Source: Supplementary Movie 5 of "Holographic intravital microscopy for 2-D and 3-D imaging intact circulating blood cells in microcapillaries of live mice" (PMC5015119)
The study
The authors use label-free holographic (quantitative phase) microscopy to image blood cells in mesentery capillaries of live, anaesthetised BALB/c mice, and examine capillary flow in a sepsis model induced by lipopolysaccharide (LPS).

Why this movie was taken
It is the control for the LPS experiment; this mouse received only 100 µl PBS into the tail vein. No dye is used: the signal is optical phase delay, which for red blood cells reflects haemoglobin dry mass. Stationary signal from surrounding fat tissue is subtracted, so moving cells stand out. No colour bar is shown; darker red presumably means greater phase delay, on pale yellow background. Six panels play together: t = -5 min, PBS injection, and 15, 30, 45 and 60 min. Each is a 500 ms recording at 1,000 frames per second; the printed elapsed time runs from 1 to 500 ms. Field of view 57.2 µm × 57.2 µm per panel; scale bar 10 µm.

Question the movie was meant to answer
How does red blood cell flow through these vessels compare between the recordings made before and after PBS injection?

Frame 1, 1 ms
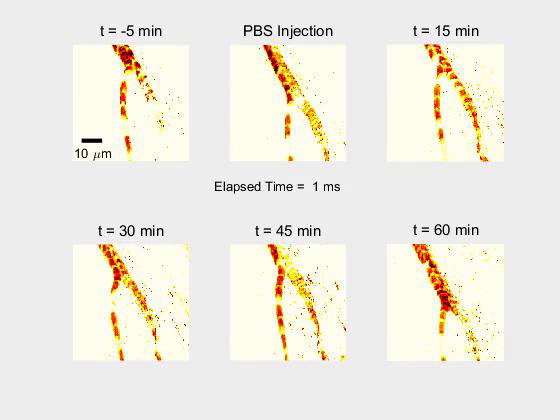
Red blood cells are threading a forked capillary network in the living mouse mesentery, where one wider vessel joins two narrower branches. Each cell is a soft, nucleus-free bag of haemoglobin, whose dry mass delays light and makes the cell visible without dye; plasma contributes little contrast. Mouse red cells are about 6 µm across, so in a vessel narrower than that they must fold and travel in single file, driven by the pressure difference along the vessel and keeping their membranes close to the wall for gas exchange.

Red cells occupy the wider vessel and the steeper branch at all six time points, although a still frame cannot show whether they move. In the wider vessel they crowd and overlap, while in the steeper branch they form a file of separate, elongated bodies only about 3 µm wide, divided by plasma gaps. The oblique branch is less even: discrete cells show at 15 min, it is grainy at 45 and 60 min, and at -5 min it holds only a broken row of small spots, which could mean few cells, stalled cells or poor phase recovery.

PBS carries no endotoxin, so this mouse tests whether injection, anaesthesia and time alone disturb flow. One frame cannot give speed or direction, so whether the fork divides or merges the stream remains open.

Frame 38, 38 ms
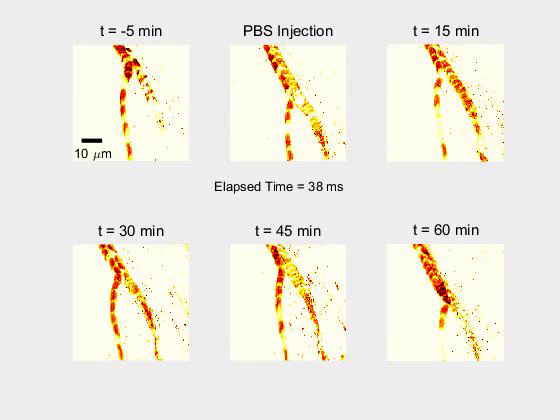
Red cells in the steeper branch are flowing toward the junction and emptying into the wider vessel, so this branch drains into the fork. The plasma gaps show it: before injection, one gap travels with its neighbouring cells up to the fork. At 60 min the last cells of a train reach the junction with almost cell-free plasma behind them, and at 15 min a long gap follows a cluster while a new cell enters from the far end. Near the fork the cells travel at about 0.5 mm/s before injection and at 45 min, 0.6–0.7 at injection and 60 min, and 1 mm/s at 15 and 30 min.

The oblique branch differs sharply between recordings. Before injection its row of spots keeps its place while cells stream past in the steeper branch, so it is probably stalled, unless the spots are stray phase errors. In the other five, its cells or fine stripes drift forkward: roughly 0.4–0.5 mm/s at injection and 15 min, 0.2–0.3 at 30 and 45 min and 0.1 or less at 60 min. The fork therefore merges two streams, probably into a small collecting venule. At injection and 45 min they show as a dense lane beside a paler, grainier one.

Uneven cell spacing is already present before injection, so gaps alone do not signal impaired flow.

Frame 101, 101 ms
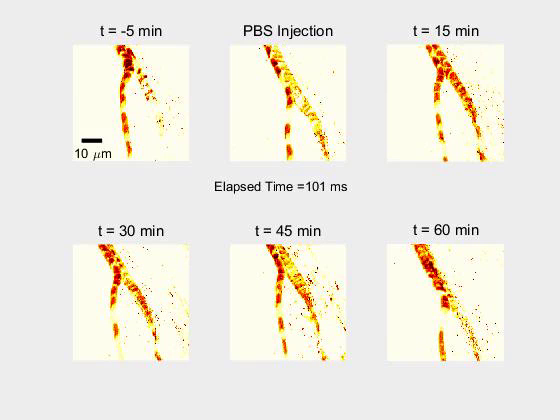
Red cells keep entering the junction from the steeper branch as irregular trains. At 15 min a new train fills the earlier plasma gap, its leading cell advancing at about 0.9–1 mm/s until it merges. At 60 min a pair of cells takes longer, about 0.6 mm/s, before nearing the fork with a further train behind. The same ranking holds for all cells passing in this interval, so it describes these recordings rather than single passages, but moment-to-moment pressure could still set it.

At injection, gaps from this branch break the dense lane of the wider vessel into separate cells while the paler, striped lane beside it persists. The stripes are cells from the oblique branch, moving at nearly 0.4 mm/s there, so two laminar streams run side by side.

At 60 min the wider vessel stays crowded although the steeper branch delivers only a few cells. Its cells move at only about 0.2 mm/s, a third of the speed in the steeper branch, so each stays longer and the vessel remains full. The oblique branch adds few, since its contents creep at about 0.1 mm/s. Before injection that branch's row has still not moved.

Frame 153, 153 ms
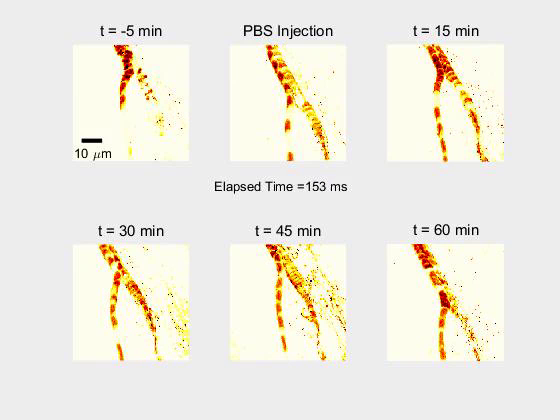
Flow quickens in both branches together at injection and at 15 min. Red cells in the steeper branch rise from about 0.7 to 0.9 mm/s at injection and from 0.9 to nearly 1.3 at 15 min, while those in the oblique branch rise from roughly 0.4 to 0.5 and from 0.45 to 0.6. A change shared by two separate feeders points to the pressure across the whole fork, not to events inside one capillary.

Cell supply also rises and falls within tens of milliseconds. Before injection, the last cells of a train move up toward the fork at about 0.6 mm/s and leave almost cell-free plasma behind. At 30 and 60 min the reverse happens, as new files fill earlier gaps, the latter at about 0.6 mm/s. Upstream bifurcations probably cause this, since diverging branches elsewhere share red cells unevenly (PMC5114676), so one snapshot's cell count is a poor measure of perfusion.

At 15 min, a paler, cell-poor stretch in the oblique branch also shifts toward the fork. Before injection that branch remains motionless, so not every vessel is perfused at every time point.

At 60 min the wider vessel now breaks into clusters, because gaps from the steeper branch have arrived there after their slow transit.

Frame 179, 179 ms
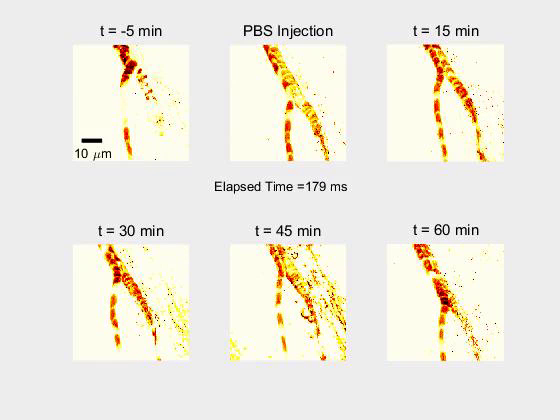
Red cells keep draining through the steeper branch toward the junction. Near the fork they travel at about 0.4–0.5 mm/s before injection, 0.8 at injection, 1.4 at 15 min, 0.8 at 30 min and 0.6–0.7 at 45 and 60 min. The pre-injection cells are the slowest, so PBS has not slowed this vessel.

Before injection, a new short train moves in behind the long plasma gap as the older train leaves. At 15 min flow is still accelerating: the plasma gap is swept out through the fork within about 15 ms and closely spaced cells follow it. A denser run of cells in the oblique branch also advances to the fork and fills its paler stretch, at roughly 0.7 mm/s. Both branches again speed up together, which favours a rise in the pressure driving them.

At 60 min cells crowd at the junction while a gap in the wider vessel shifts only slowly, perhaps 0.3 mm/s. Crowding is probably the slowing and merging of incoming cells, since those downstream keep moving; adhesion or plugging would be expected to hold them in place.

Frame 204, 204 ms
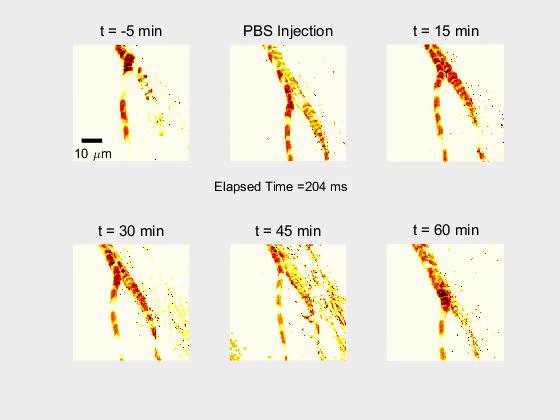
Red cells slow as they leave the narrow steep branch and enter the wider junction. Before injection, the rear of the old train advances only about 0.2 mm/s through the fork, while the train behind it travels at roughly 0.5 mm/s and shortens the plasma gap between them from about 21 to 14 µm. The same flow through a larger cross-section moves more slowly, and here the lumen filled by cells roughly doubles in width, so cells bunch there. Their overlap along the light path probably explains the strong phase delay at the fork, which also persists at 60 min while cells keep arriving.

At injection, a separate cell crosses into the dense lane at about 0.6 mm/s with a train close behind, about three times as fast as cells cross the fork before injection. At 30 min, following cells close the gap below the fork. At 15 min, a new plasma gap opens in the oblique branch as cells ahead move on.

Before injection, the evenly spaced spots in the oblique branch stay put. They lie in line within its lumen, so they are more likely a stalled row of cells than phase errors. The wider vessel is then fed almost entirely by the steeper branch, which fits its slow flow, under 0.2 mm/s.

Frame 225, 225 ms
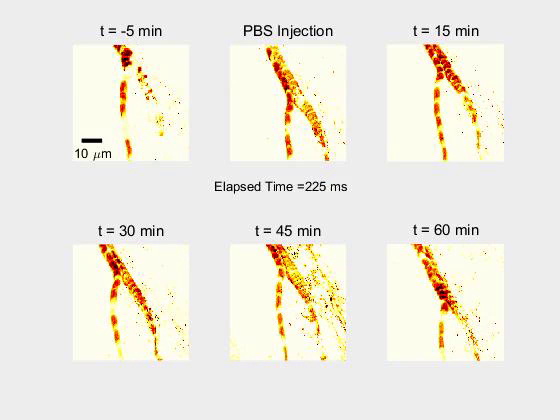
Both branches are visibly feeding the junction at 15 min, where the rear of a dense run in the oblique branch moves about 17 µm toward the fork, roughly 0.8 mm/s, and sparser, fainter cells follow it. The oblique stream slows as it approaches the fork, to about 0.6 mm/s, as its lumen broadens, just as the steeper stream does. It drains forkward more slowly at injection (about 0.5 mm/s), 30 and 45 min (about 0.2) and 60 min (about 0.1), while the pre-injection row stays almost still.

Before injection, the pair in the steeper branch advances at 0.4–0.6 mm/s while the old train ahead creeps through the fork at about 0.1 mm/s, halving the plasma gap between them to about 7 µm. A new cell enters behind, at perhaps 0.8 mm/s. At 60 min a cell travelling at about 0.55 mm/s reaches the back of the crowded junction, whose cluster shifts at about 0.2 mm/s. Bunching where cells leave the narrow branch thus occurs with and without PBS, and the cluster's continued movement argues against complete plugging.

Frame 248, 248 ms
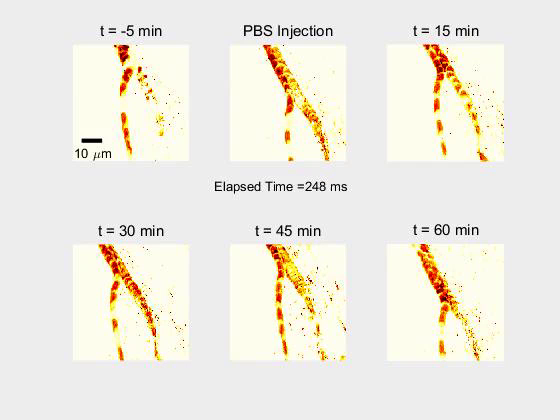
Cells arriving at the junction slow first and are caught by those behind, which shows bunching within a single train. Before injection, the leading end of the train in the steeper branch advances about 0.3 mm/s while its rear moves at 0.4–0.5 mm/s, so the train shortens from roughly 17 to 13 µm and closes on the cells ahead. Fresh cells behind move at nearly 0.6 mm/s. At 60 min, a cell moving at a similar 0.5 mm/s joins the crowded fork and another follows.

At injection, the last cell of a train reaches the fork at about 0.9 mm/s, and a new cell enters behind the plasma gap at a similar speed. At 15 min cells near the fork move at nearly 1.3 mm/s. Speed is thus lowest before injection and at 60 min and highest at 15 min, which is not a progressive decline after PBS.

At 15 min, the dense run in the oblique branch has drained into the fork, leaving separate cells with another entering from the far end. Before injection, that branch's row has moved by less than 1 µm in a quarter of a second, so it is probably stalled. Brief stalls are known in single capillaries of mouse cortex (PMC12340613); their cause here is not visible.

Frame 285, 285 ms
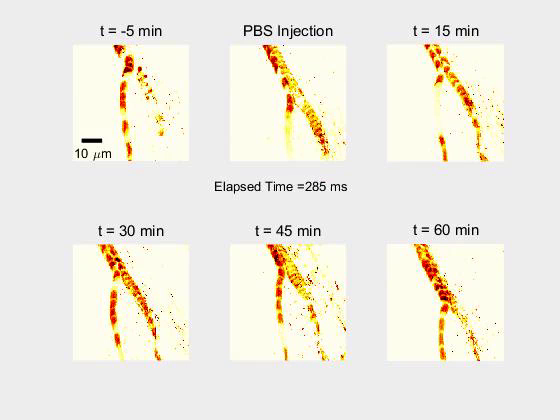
Red cells still reach the junction in bursts, and each slows as it leaves the narrow steeper branch. At 15 min one cell crosses almost the whole branch at about 1.3 mm/s, easing to roughly 1 mm/s near the fork, with some 25 µm of nearly cell-free plasma behind it before the next pair enters. At injection, the rear of a short train covers about 20 µm at 0.8 mm/s and also slows at the fork, leaving plasma behind.

Before injection, a train moves at about 0.4 mm/s while the cells ahead clear the fork at 0.3 mm/s, so the gap shrinks from roughly 9 to 4 µm. At 45 min a gap opens in a formerly full file, whereas at 60 min the branch fills.

Repeated passages now suggest that 15 min is truly the fastest recording, while the pre-injection and 60 min passages are similarly slow. That is not progressive slowing after PBS; drifting upstream pressure or arteriolar tone is a possible cause.

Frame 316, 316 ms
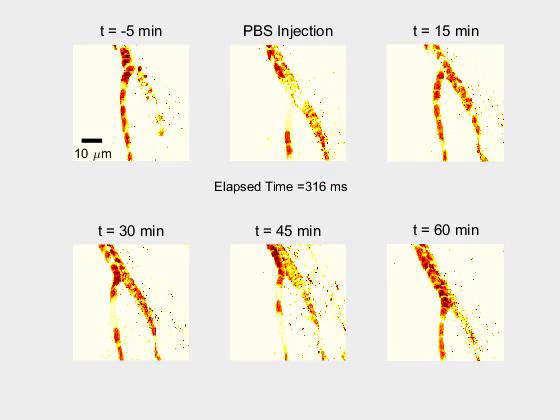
Plasma gaps from the steeper branch are now passing into the wider vessel, which shows how each branch contributes to its cell content. At 15 min cells leave this branch and about 25 µm of nearly cell-free plasma follows them through the fork. The wider vessel then thins to little more than the cells arriving from the oblique branch, as expected where the two streams merge. The next train reaches the fork behind the gap, its leading cell slowing from about 1.1 to 0.75 mm/s.

At injection, the previous train's rear clears the fork at roughly 0.5 mm/s while a new pair enters the steeper branch at 0.85 mm/s. Cells from the oblique branch meanwhile keep coming at about 0.4 mm/s. At 45 min, a lone cell advances at about 0.7 mm/s with almost cell-free plasma behind it; at 30 min cells move at 0.6–0.8 mm/s.

Speeds depend on where along the tapering branch they are taken, but over the same stretch before the fork 15 min still leads at about 1 mm/s, against 0.65 at 30 and 60 min, 0.55 at injection and 45 min and 0.5 before injection.

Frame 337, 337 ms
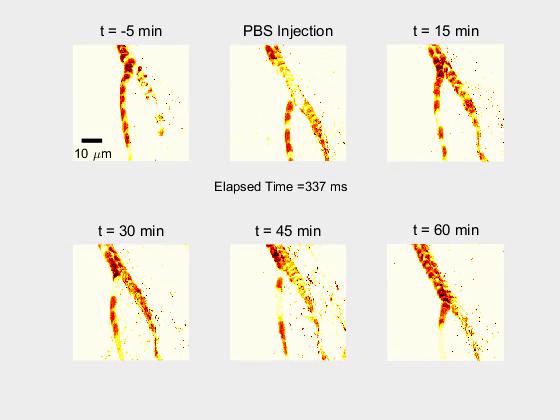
Each stream entering the junction now sets what the wider vessel carries. At 15 min, the train from the steeper branch crosses the fork behind the plasma gap, and the wider vessel, recently nearly down to the oblique branch's cells, fills again and delays light strongly where cells probably overlap. At injection the opposite occurs: the dense lane clears as its last cells leave, while the paler lane beside it persists, supplied by the oblique branch at about 0.4 mm/s. The next pair approaches the fork, easing from about 0.8 to 0.6 mm/s.

Following cells again catch those slowing ahead. At 30 min the leading cell behind the gap moves at 0.7 mm/s against 0.55 for the rear ahead; at 45 min a pair at nearly 0.8 mm/s gains on a lone cell at 0.5.

At 60 min the train's rear clears most of the branch at roughly 0.7 mm/s, somewhat faster than the pre-injection file, although cells in the two wider vessels remain similarly slow, about 0.2 mm/s. Pre-injection and 45 min cells are slowest near the fork, about 0.5 mm/s, and 15 min fastest, with a new cell entering at 1.2 mm/s, giving no sign of slowing after PBS.

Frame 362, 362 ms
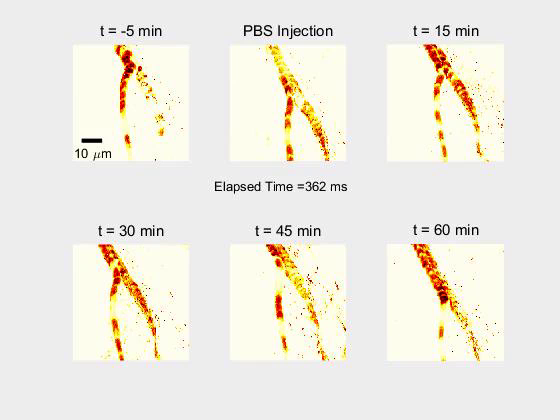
Red cells in the pre-injection branch have sped up within their own recording: near the fork they have gone from about 0.5 to nearly 0.6 mm/s, and a lone cell enters behind the plasma gap at nearly 1 mm/s. As packed cells leave, plasma replaces them and could lower the branch's resistance. A pressure change is at least as likely, because in this recording earlier swings in speed did not follow how many cells the branch held.

At injection the leading cell crosses the fork at about 0.5 mm/s, restoring the dense lane beside the persistent paler stream. At 30 min a train covers 14 µm and closes the gap at the fork. At 45 min a train gains on a lone cell slowing to 0.4 mm/s there. At 60 min the old train clears and a new cell enters at perhaps 0.8 mm/s. At 15 min closely spaced single cells keep arriving at about 1 mm/s.

Most recordings overlap in speed at some moment, but 15 min has stayed above anything seen before injection. Before injection the oblique branch's row has moved by only about half a micrometre. PBS has therefore not slowed flow here, though the recordings are not alike.

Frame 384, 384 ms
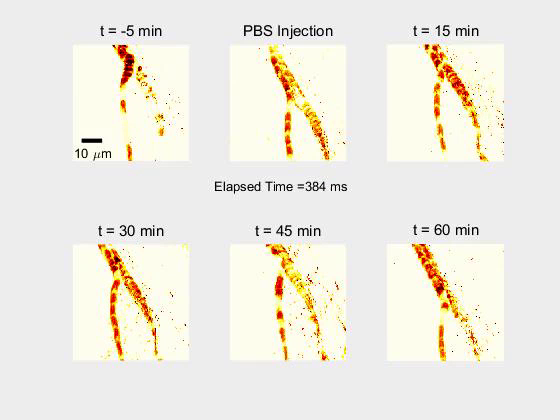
Red cells become closely stacked as they leave the narrow branch. Before injection, elongated cells of the steeper branch give way at the fork to a dense pile with narrow transverse bands, probably cells shortening and turning broadside where the vessel widens and flow slows. This shape change, as well as overlap, may explain the strong phase delay there. The lone cell behind travels at about 0.75 mm/s against 0.6 for the rear ahead, so their gap shrinks from roughly 11 to 7 µm as a new cell enters.

At 30 min the steeper branch accelerates, from about 0.7 to 1 mm/s, while a packed file is filling it. The oblique branch quickens slightly at the same time. Speeding up with a full lumen argues for a rise in driving pressure and against plasma-filled capillaries simply offering less resistance. At 45 min the leading train slows to 0.45 mm/s while cells behind approach at 0.6, and its earlier plasma gap now thins the wider vessel. At 60 min a cell nears the fork at 0.6 mm/s with a train following. At injection, the dense lane extends downstream again.

Branch supply thus stays intermittent without lasting blockage of the steeper branch.

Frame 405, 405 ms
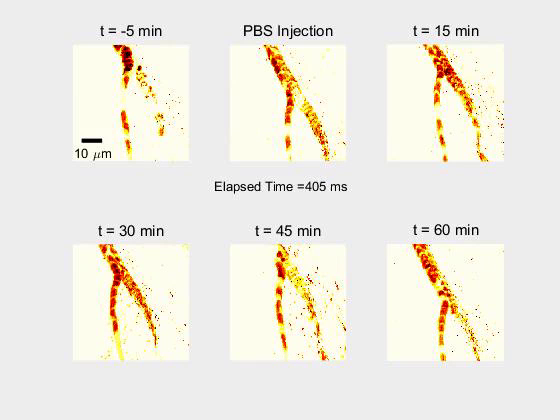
Red cells slow toward the fork in every branch that carries flow, which fits vessels that widen there. Plasma is incompressible and the steeper branch shows no side branch, so the same volume must pass each point; a wider lumen therefore shortens a plasma gap without any change in driving pressure. Before injection, the lone cell reaches the fork at about 0.6 mm/s, the train behind follows at roughly 0.8, and their gap shrinks from about 15 to 12 µm while the pile ahead clears at only 0.3.

After PBS the pattern is similar. At injection the train's rear moves at about 0.6–0.7 mm/s and a new cell enters at roughly 0.8. At 45 min the leading cells reach the fork at 0.4 mm/s and refill the thinned wider vessel; at 60 min a train arrives at 0.5. At 15 min a new gap opens. At 30 min a packed file runs at 1.1 mm/s near the fork and about 1.4 farther back, its fastest yet, with plasma only now entering behind it.

Pre-injection flow in the steeper branch now matches that at injection and 45 min, but its wider vessel remains the slowest, about 0.2 mm/s. Since the 30 min branch is fastest while full, shifts in driving pressure explain these changes better than cell content.

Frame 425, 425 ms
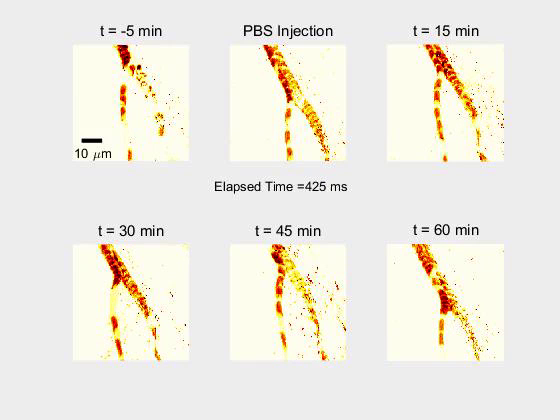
Red cells in the steeper branch at 30 min are still moving fast as it empties. The rear of the packed file covers about 23 µm to the fork, roughly 1.1 mm/s, and two new cells follow behind a long plasma gap at a similar speed. The quickening began while the file still filled the branch and does not increase as plasma takes its place, so lower resistance is not needed to explain it; a rise in driving pressure is more likely.

Cells leaving the branch may also spread sideways. Before injection, the lone cell drifts toward the oblique branch's side of the fork and nearly stops, while the train behind advances at 0.65–0.8 mm/s. The oblique branch's row beside it has begun to creep forkward, by about 1 µm since the start, with new cells edging in from the far end, so the spots are real cells. At 60 min arriving cells pile into a broad cluster, its front creeping at perhaps 0.3 mm/s. The oblique branch moves at only about 0.1 mm/s there, probably too little to confine them to one lane, unlike at injection, where its paler lane persists.

The 15 and 30 min recordings are now the fastest, at about 1 mm/s near the fork, so flow has not declined with time since PBS.

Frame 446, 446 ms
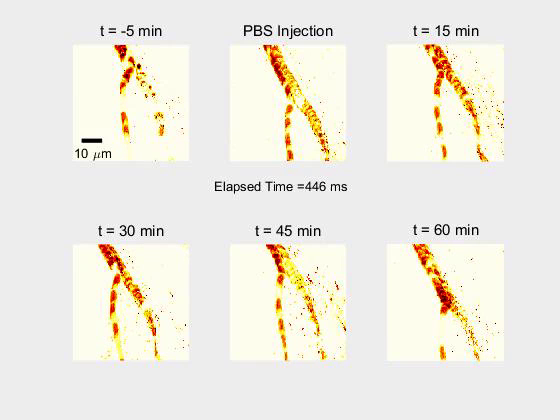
Red cells before injection keep taking the same curved route out of the steeper branch. The leading end of the train bends toward the oblique branch's side of the fork, reaching where the lone cell had lingered. That cell's drift therefore probably followed the outlet's shape, rather than the sideways spreading I proposed. The train's leading end moves at about 0.45 mm/s and its rear at 0.6–0.7, while the pair behind approaches at 0.85, cutting the plasma gap from roughly 15 to 11 µm. The neighbouring oblique row creeps on, having shifted almost 2 µm in all, at least twenty times more slowly than these cells.

At 30 min the fast-moving cells reach the fork at about 1 mm/s and almost close a 14 µm gap. In the oblique branch, the rear of a dense run shifts forkward at only about 0.3 mm/s, so two merging capillaries carry quite different flows.

At 60 min the train's rear reaches the fork at about 0.7 mm/s, leaving plasma before a new cell enters. The injection, 15 and 45 min branches stay supplied. Flow in the steeper branch remains intermittent but unimpaired after PBS.

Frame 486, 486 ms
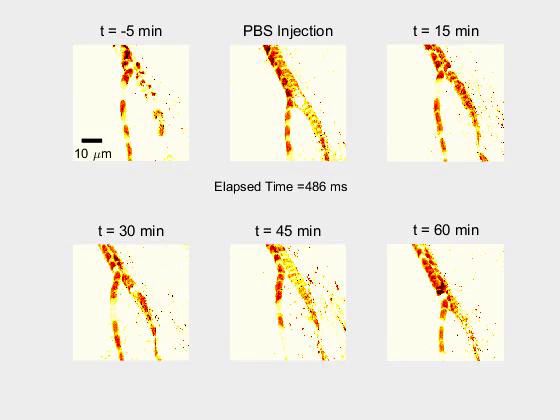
Red cells before injection refill their branch without a clear loss of speed. A cell entering behind a plasma gap starts at about 1 mm/s and eases to 0.7 as it nears the fork, but the lone cell that earlier ran through the almost empty branch took the same time, about 34 ms, over the same 30 µm. Its slowing therefore reflects the widening lumen, and added cells do not measurably raise the branch's resistance. Beside it, the oblique row has crept more than 2 µm since the start, so that branch is almost, but not wholly, at rest.

At 60 min the crowded cluster pulls clear of the fork at roughly 0.2–0.3 mm/s, letting a plasma gap open just as a new train arrives at about 0.6. The cluster was therefore slow traffic, not a plug. At 30 min a denser run in the oblique branch shifts forkward at about 0.3 mm/s, ahead of a broad cell-poor stretch, supporting its slower flow. At 15 min a train crosses the branch at about 1 mm/s, at 45 min plasma follows the last cells, and at injection the file stays full.

Both before and after PBS, flow in the steeper branch is intermittent but sustained, with no consistent slowing.

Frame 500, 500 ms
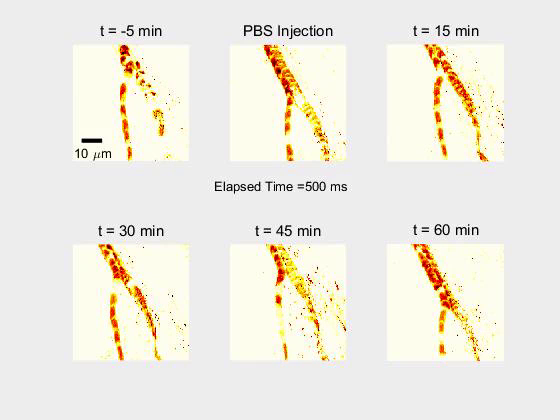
Red cells are still draining through the steeper branch in all six recordings as the movie ends. Near the fork they move at about 0.6 mm/s before injection, 0.55 at injection, 0.9 at 15 and 30 min and 0.6 at 45 and 60 min, where those ahead slow to 0.3 at the fork. Catching-up also continues: at 30 min the gap at the fork shrinks from roughly 10 to 7.5 µm.

At 45 min the branch is nearly empty, with a new cell only just entering, yet flows no faster than the well-filled pre-injection branch. Cell content therefore does not set speed here; driving pressure or resistance elsewhere probably does.

The oblique branch shows the largest difference. Before injection its row of cells has moved less than 3 µm in half a second and most of that in the last 100 ms, about 0.02 mm/s, whereas every later recording shows steady drainage, fastest at injection and 15 min and only about 0.1 mm/s at 60 min.

Flow was thus lowest before injection, highest at 15 and 30 min, and lower again by 45–60 min. PBS did not impair it, but one mouse and half a second per time point cannot show whether PBS, anaesthesia or spontaneous change caused the rise.

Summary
Red blood cells fold into single file in a narrow mesenteric capillary, pass a junction with an oblique branch and enter a wider vessel, probably a small collecting venule. Cells and plasma gaps in the steeper branch move toward the junction in all six recordings, at about 0.4–1.4 mm/s near the fork. The oblique branch also drains forkward at injection and at every later time point, so two streams merge; at injection they run as a dense and a paler lane side by side. Before injection, however, the oblique branch's row of cells is almost stationary, creeping less than 3 µm in 500 ms.

Cell supply is intermittent. Before injection, a long gap (179 ms) gives way to a packed file by 316 ms. At 15 min, plasma leaving the steeper branch thins the wider vessel at 316 ms, and the next train refills it by 337 ms. Cells slow and bunch at the fork, where the lumen roughly doubles in width. Even the crowded 60 min cluster keeps creeping forward and clears by 486 ms, so it was not a plug.

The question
Flow was not impaired after PBS, but the recordings are not alike. Typical speeds in the steeper branch just before the fork are 0.54 mm/s before injection, then 0.66 at injection, 1.0 at 15 min, 0.86 at 30 min, 0.60 at 45 min and 0.64 at 60 min. At 15 min (0.9–1.4) the range lies wholly above that before injection (0.4–0.7); the 45 and 60 min ranges overlap it. The oblique branch follows a similar course: almost still before injection, roughly 0.4–0.6 mm/s at injection and 15 min, about 0.25 at 30 and 45 min and 0.1 at 60 min. The wider vessel goes from about 0.2 to 0.6 and back to 0.2–0.3 mm/s. Flow therefore rises and then returns toward its starting level in the steeper branch and wider vessel, with no stoppage after PBS. Whether the injected volume, anaesthesia or spontaneous change caused the rise cannot be told from one mouse and half a second per time point, and the field shifts slightly between recordings. The movie contains no LPS comparison.

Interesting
The oblique branch was nearly stalled in the control's own baseline, so a stalled capillary alone is not evidence of sepsis. I am confident that its cells barely move, since they creep together late in the recording while fixed specks do not. The cause is a guess: an upstream plug or balanced pressures at its two ends. Brief stalls are known in single capillaries of mouse cortex (PMC12340613). Longer baseline recordings and imaging upstream would show how often it stops.

Speed changes are often shared by both branches: at injection they rise and fall almost in step, peaking near 130–150 ms, and at 30 min both quicken late. Speed is not higher when the branch holds fewer cells; at 30 min it peaks with a packed file (384–405 ms). This favours a changing driving pressure over local resistance. Breathing, heartbeat or arteriolar tone could each supply it; recording these alongside several seconds of flow would separate them.

Before injection, cells change from elongated bodies to a closely banded stack at the fork (384–405 ms). They may shorten and turn broadside as the vessel widens. I am moderately sure of the stacking but not of the orientation, since overlapping cells could look similar. Three-dimensional holographic tomography with plasma-labelled lumen measurements would separate these.

